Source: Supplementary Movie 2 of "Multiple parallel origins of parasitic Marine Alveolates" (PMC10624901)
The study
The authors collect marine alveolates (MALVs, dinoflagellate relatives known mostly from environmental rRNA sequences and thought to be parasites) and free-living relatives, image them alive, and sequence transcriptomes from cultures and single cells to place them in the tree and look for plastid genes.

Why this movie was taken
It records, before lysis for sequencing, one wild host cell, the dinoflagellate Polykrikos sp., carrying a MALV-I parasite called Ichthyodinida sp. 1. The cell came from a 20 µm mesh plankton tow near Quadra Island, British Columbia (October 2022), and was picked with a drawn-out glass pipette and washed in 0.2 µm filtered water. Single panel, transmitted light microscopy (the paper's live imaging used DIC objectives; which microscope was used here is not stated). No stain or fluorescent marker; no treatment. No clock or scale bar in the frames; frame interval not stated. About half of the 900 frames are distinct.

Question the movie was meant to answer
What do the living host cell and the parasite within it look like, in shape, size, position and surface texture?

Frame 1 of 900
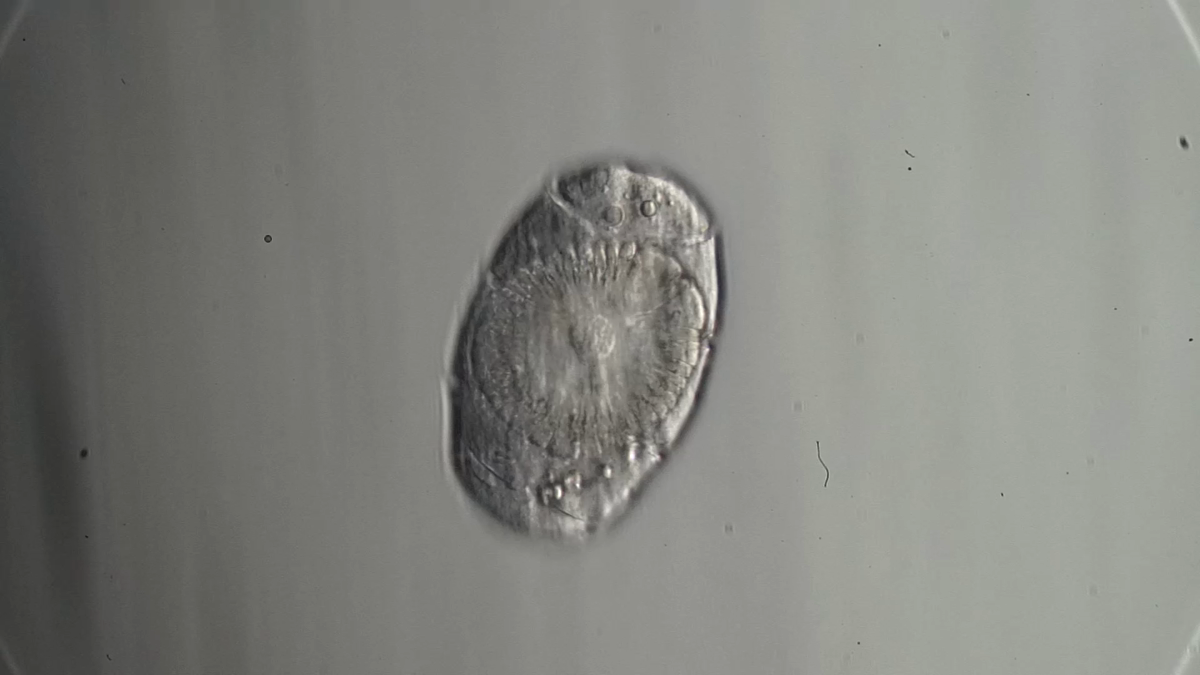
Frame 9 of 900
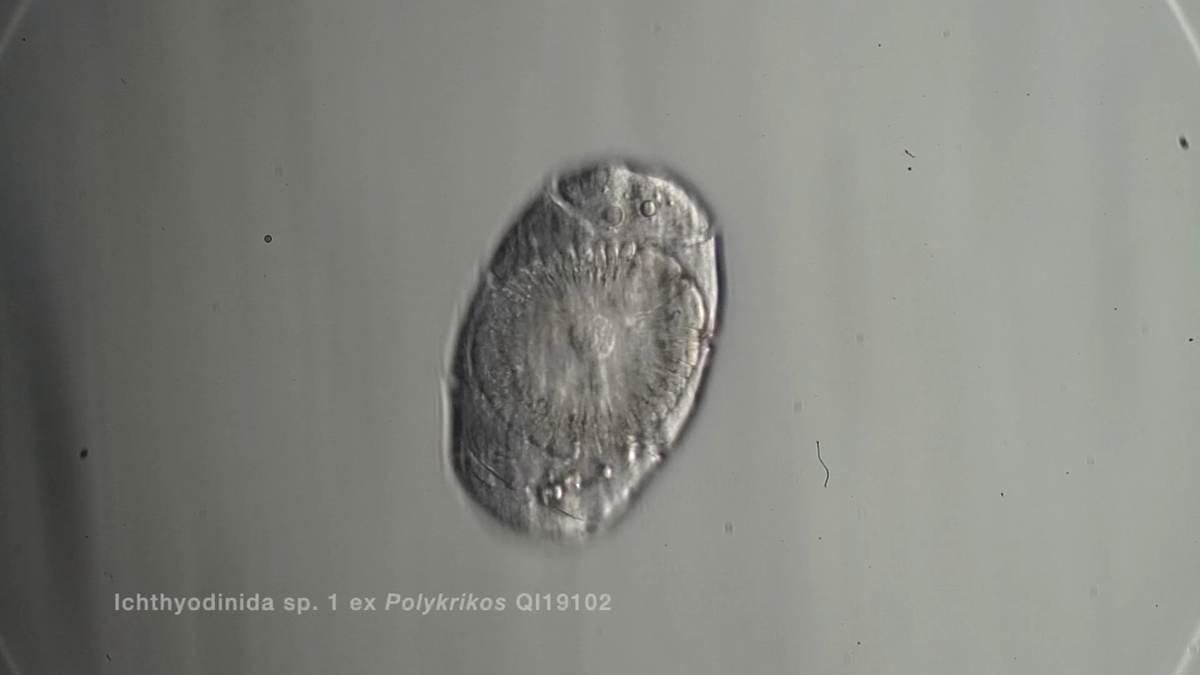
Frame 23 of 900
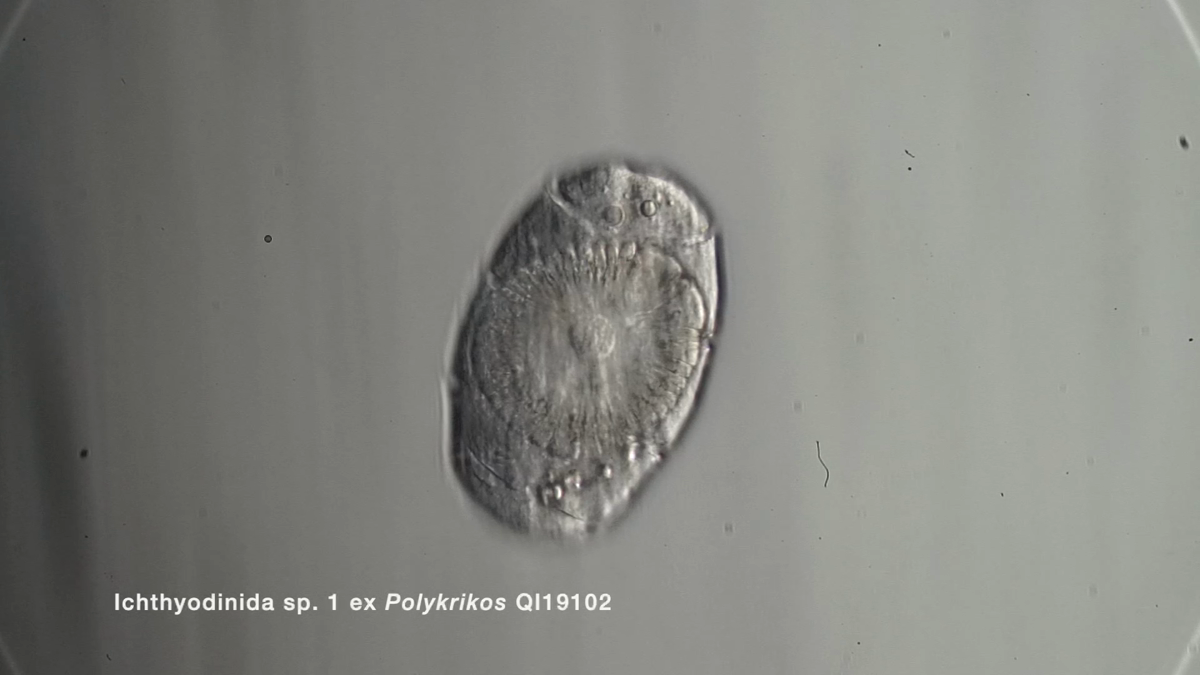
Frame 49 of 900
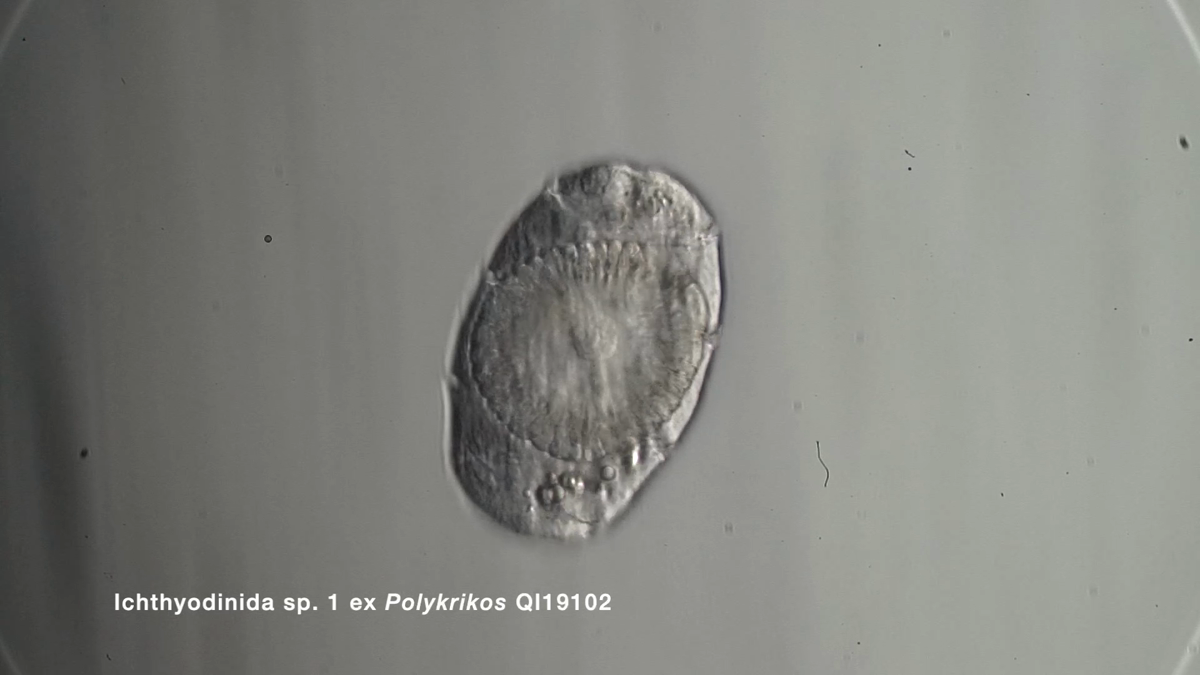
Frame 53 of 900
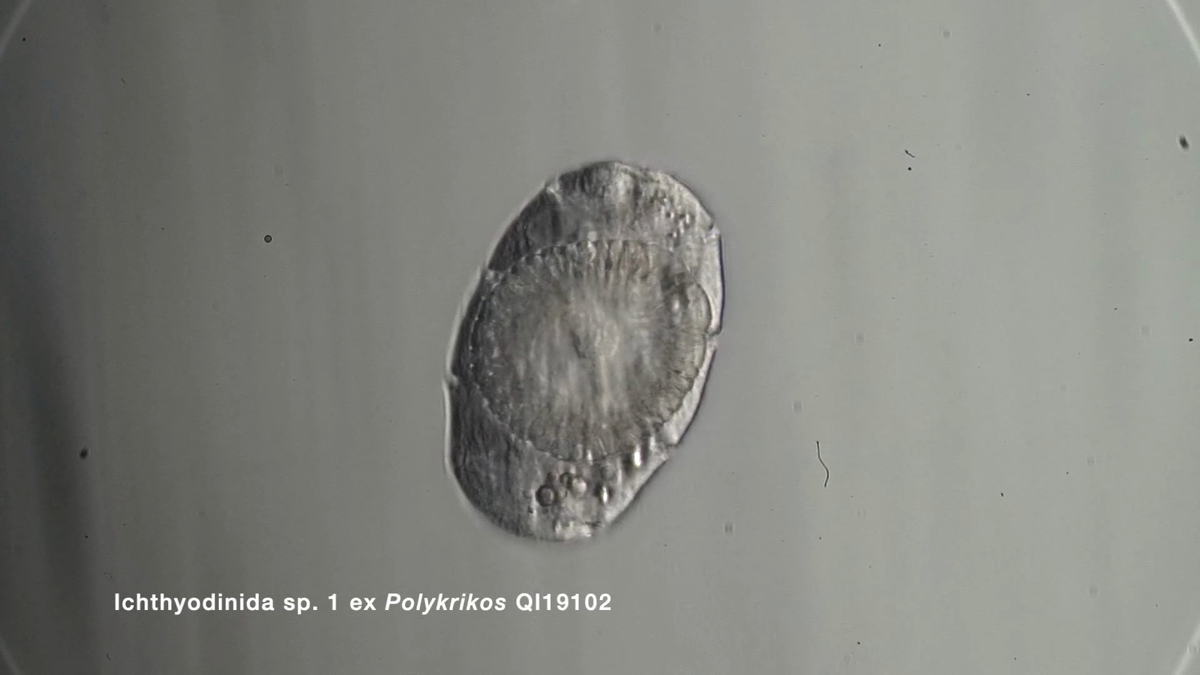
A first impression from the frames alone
A very large trophont has only one visible nucleus-like body, small, coarsely grainy and knobbly, with a dark edge. Seen: one rounded grainy body about a fifth as wide as the trophont lies where the striations converge. A dark slit persists along its edge when the grain is out of focus. No second such body appears at any depth visited. Established knowledge: Amoebophrya trophonts become multinucleate as they grow. Inference: if this body is the nucleus, this Ichthyodinida grows to a size filling the host while still uninucleate, a different order of growth and nuclear division. The coarse grain could be condensed chromatin, but a packed inclusion is possible.

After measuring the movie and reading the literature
Giant plankton parasite shows one central nucleus-like body
In the one infected cell filmed, a parasite about 80 micrometres across shows one grainy rounded body about 16 micrometres wide at its centre, which the authors already call its nucleus; the unstained movie cannot show that it is the only one.

The tests that would settle this, a DNA stain and a complete focus series, do not exist for this cell. What follows rests on one unstained cell (1 of 1).

The movie is a focus sweep through a still Polykrikos cell holding a very large parasite. The first reader saw one nucleus-like body at its centre and suggested that the parasite fills its host while keeping a single nucleus.

The body is there. It is rounded, knobbly, about 47 by 48 pixels, and lies where the radial grooves converge. The parasite is about 240 by 216 pixels, so the body is about a fifth as wide, or 16 µm on the authors' size. It sharpens at frames 1-43, 135-145 and 795-821. Its pattern repeats on all three visits, with correlations of 0.95 and 0.91 to the first, against at most 0.25 at 513 other interior positions.

Several results weaken the rest. The dark edge partly follows the shading of the whole image, although a short dark streak remains out of focus. The body's contrast is only modestly above its surroundings. It is sharpest at the end of the focus travel, so its far side was not imaged. A second grainy patch appears at the opposite end, probably host granules. Small unstained nuclei would not be seen. 'Only one nucleus' is therefore not shown.

None of the two other MALV-I movies shows a matching body, but they are other lineages and probably other stages.

The best explanation is ordinary: a central nucleus in a mature trophont. The source paper says so for this cell and movie: a 'fried egg-like' inclusion with 'a central nucleus and centripetal grooves on a cuticular disc'. Fig. 2c shows another focus where it is barely visible. The main rival for the body is the hub of the grooved disc, sharp in the same frames.

The contrast with Amoebophrya is fair: open papers call its late stage multinucleate. But Amoebophrya is the wrong yardstick. Fig. 3 places this parasite with dinoflagellate-infecting parasites labelled Euduboscquella, apart from those of ciliates. It is established knowledge, not checked here, that Euduboscquella-type trophonts grow large with one nucleus; the primary descriptions were not found in the open archive.

Seen: one rounded grainy body. Untested: DNA, number of nuclei, growth history, chromatin state. The observation is already in the source paper, and what remains new, a nucleus small for its cell, cannot be established from one unstained cell.

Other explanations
1. Central hub of the cuticular disc, or an opening where the grooves meet (about 0.12). For: at the convergence, sharp in the same frames as the groove scallops. Against: closed rounded outline with internal knobs; the authors' identification.
2. Packed inclusion in the parasite, or a host body above or below it (about 0.08). For: no stain, and its depth is not bracketed. Against: central placement, unlike the host's refractile vesicles.
3. Multinucleate trophont whose other nuclei are invisible (about 0.25; compatible with the body being a nucleus). For: unstained small nuclei could hide in the streaks and the far side is not imaged. Against: the authors report one central nucleus.
4. Optical or compression artefact (below 0.02): same pattern on 3 of 3 visits, correlation 0.91-0.95 against at most 0.25 elsewhere.

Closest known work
Nearest: PMC10624901 (source, opened): same cell and same body, called a central nucleus. Left as new: only the explicit size ratio (about a fifth of the trophont width) and the unproved idea of growth while uninucleate.
PMC7793755 (opened by passages): Amoebophrya A120 ends infection as a 'multinucleated sporont'; supports the contrast, but a different clade (MALV-II).
PMC10464665 (opened by passages): Amoebophrya trophonts replicate their nuclei, are multinuclear and reach up to 20 µm; its reference list has Jung et al. 2016 on Euduboscquella costata.
PMC11468006 (opened by word search): hidden syndinian infections in dinoflagellates; no match for nucleus, trophont or Euduboscquella.
PMC6723414 (opened by word search): nothing returned on trophont nuclei.
Primary Euduboscquella/Duboscquella descriptions were not found in the open archive; that their trophonts are uninucleate is established knowledge, not verified here.

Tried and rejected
Contrast map for counting body-like patches: dominated by host vesicles, grooves and edges, not usable to count nuclei. Body contrast against same-size interior boxes: only modestly above median. Focus ordering: misplaced frames such as 899; corrected by direct matching. Template matching shows a fixed structure, but a template of this body cannot exclude nuclei that look different. Movies 3 and 4: body not seen. Condensed chromatin: knobs are only a few pixels wide and cannot be told from other granules. Second grainy patch (frames 335-437): probably host granules, not settled.

